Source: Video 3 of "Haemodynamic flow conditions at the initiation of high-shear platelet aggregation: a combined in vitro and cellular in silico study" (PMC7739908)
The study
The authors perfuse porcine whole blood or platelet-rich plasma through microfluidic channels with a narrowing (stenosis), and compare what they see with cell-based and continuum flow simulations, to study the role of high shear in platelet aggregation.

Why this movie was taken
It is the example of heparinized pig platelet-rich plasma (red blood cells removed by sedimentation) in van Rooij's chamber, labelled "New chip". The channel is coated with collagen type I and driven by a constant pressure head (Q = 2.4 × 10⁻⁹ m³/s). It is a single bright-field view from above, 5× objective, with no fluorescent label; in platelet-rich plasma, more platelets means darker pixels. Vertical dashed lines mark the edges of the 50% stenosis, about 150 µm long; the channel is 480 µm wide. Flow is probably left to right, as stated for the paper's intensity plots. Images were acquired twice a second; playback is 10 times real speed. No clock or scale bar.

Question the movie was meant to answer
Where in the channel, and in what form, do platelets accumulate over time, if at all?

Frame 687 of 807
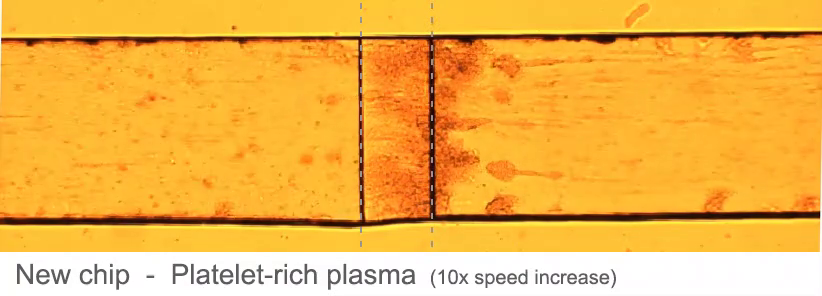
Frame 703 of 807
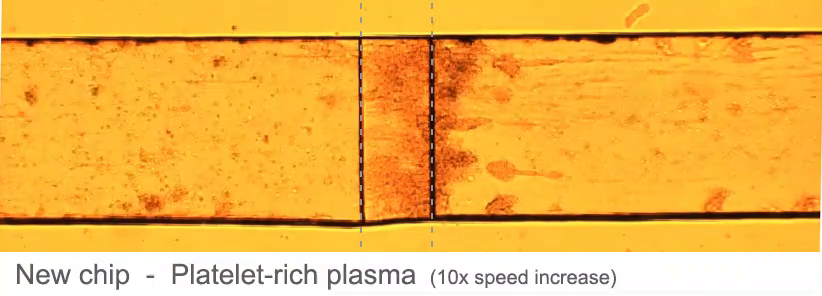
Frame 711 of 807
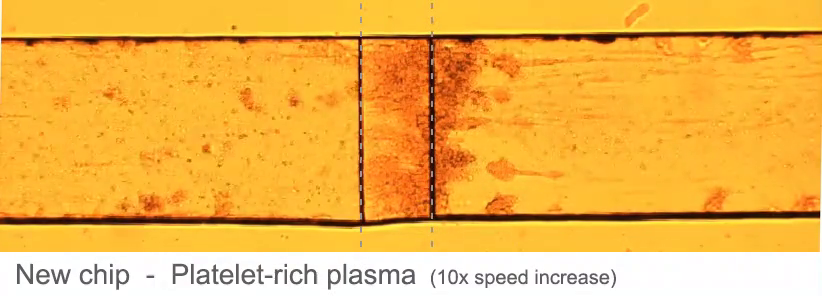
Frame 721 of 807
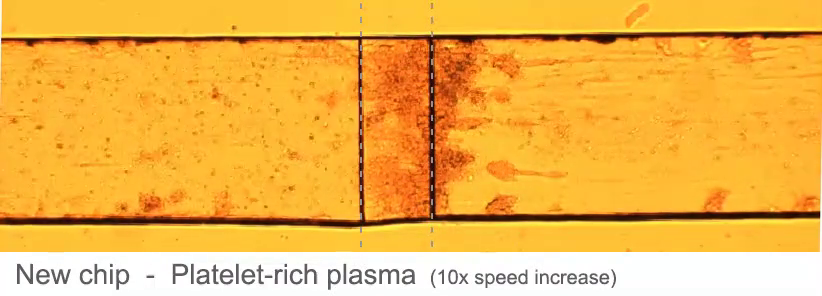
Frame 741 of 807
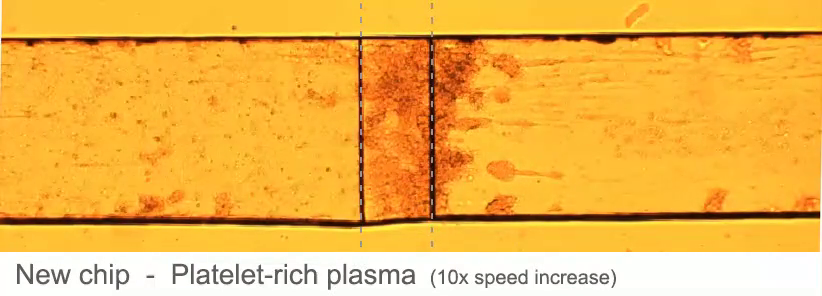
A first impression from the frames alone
The choked throat becomes a living filter: plasma still creeps through, but its suspended cells do not. Frames: upstream plasma stays full of specks and drifts toward the throat until the end, while beyond the outlet the last cloud of specks recedes and the fluid behind it is nearly as clear as at the start. Few specks are seen downstream even at frame 687, before the final slowing, so straining may begin while flow is still faster. Late deposit then concentrates as a rim on the inlet edge, like a filter cake. Settling or depletion should clear both sides. Inference: the plug moves from shear-driven capture over the throat surface to retention at its upstream face, so the growth rule changes once flow fails. Capture by adhesion and sieving by size are not separated.

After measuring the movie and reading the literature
A clogged platelet plug lets out clear plasma
In one experiment, after platelets nearly blocked a narrowed channel, fluid still crept through the plug but came out about 80% less cloudy while the fluid waiting upstream stayed as cloudy as before; a second plasma movie also cleared downstream but lacks the upstream comparison.

The tests that would settle cause (outflow counts, inert beads, blocked adhesion, a stopped channel without a plug) cannot be run on these files. What follows is one event in one movie.

When the platelet plug chokes the throat, flow does not stop. From about frame 713 specks on both sides creep left to right, mostly 4-6 px per kept pair of frames, somewhat faster far downstream. Upstream tracks end at the inlet edge.

What comes out differs from what goes in. The movie opens with clear fluid, which gives a zero for cloudiness. Upstream and downstream were equally cloudy for most of the run (about 60 x10^-3). At the end upstream is 66 and downstream 11-14, a loss of about 80%. Speck counts agree, 61 against 7, except right beside the contracting skirt, where the count stays near 21. A clear front leaves the outlet and moves away while upstream plasma stays cloudy, so local settling is unlikely.

The first reader's timing is wrong. Downstream was not clearer at frame 687. A partial loss of about 30% starts near 701-713; the larger step follows during creep.

Deposition shifts too. The outlet skirt stops growing near 711-731 and fades, while the inlet band nearly doubles from 721 to 803. Capture at the upstream face fits. But the plug's net extinction gain is about a tenth of the estimated retained influx, and the authors report that these clots contract, so the rim's origin is open.

Repetition is partial. The other plasma movie, in Casa's chip, also clears downstream (61 to 17), but deposit hides its upstream plasma and no outlet-first front was shown. In whole blood in van Rooij's chip clearing is absent: red cells cross the plug. The claim is therefore restricted to this plasma experiment. Sticking inside open pores would fit both, but pore sizes may differ and nothing is labelled.

The passages read in the source paper do not describe this. Fig. 10d looks like this same experiment before the slowing, and Fig. 13 stops at the nominal occlusion frame. Fig. 11, on first aggregates, remained unopened. The nearest opened paper, PMC7596481, reports shrinkage and treats flow as stopped. A review already states near-complete platelet capture by porous clots with pores passing red cells, and a model predicts upstream build-up on permeable clots. What remains new is a direct measurement of particle loss across a creeping platelet plug. I judge it a real, expected phenomenon, with mechanism untested.

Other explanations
1. Settling or depletion with time: about 0.05 in the main movie, where upstream at equal depth does not clear and clearing runs outward from the outlet. Not excluded in the Casa movie, which has no usable upstream control.
2. Blur, focus, exposure or compression: about 0.03. Mean extinction is insensitive to blur and normalised to the outside.
3. Clear fluid from elsewhere: about 0.04. Drift is left to right on both sides; plasma and PBS cannot be told apart optically.
4. Retention by size rather than adhesion: open, about 0.45 within the retention account.
5. The rim comes from clot contraction toward upstream rather than capture: about 0.3 that it dominates. The sister paper reports contraction, greater downstream, and some upstream movement of the clot; the unclosed budget keeps this open. Tracks ending at the inlet and particles missing downstream favour capture.

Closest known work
Nearest opened: PMC7596481 (same group, chips and plasma; opened in part). It reports clot shrinkage after occlusion, greater downstream, says shrinkage lowers permeability, and treats flow as stopped. Same: fading outlet skirt. Left as new: measured particle loss across the plug during residual creep, with upstream unchanged.

PMC6863762 (review; only search passages opened): close to 100% of passing platelets captured, porous clot, pores passing red cells. It already predicts the main result; what is left is a direct view of it in one experiment.

PMC11936424 (model; search passages opened): permeable clots raise platelet flux at the upstream face; computed, for non-occlusive clots.

PMC7739908 is the source. Others were seen only as search openings.

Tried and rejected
Straining already at frame 687: rejected. Speck counts alone: biased by blur before about frame 705 and unlikely to resolve single platelets (about 2.7 µm per pixel), so mean extinction was used. Displacements before about frame 710 are unreliable. A full repeat in the Casa movie: withdrawn, for want of an upstream control and an outlet-first order. Whole blood as proof of adhesion: reduced to a weak lean. A permeability value was not claimed. The first differencing run failed for memory. Seven literature searches found no direct report; the index covers open titles and abstracts only.

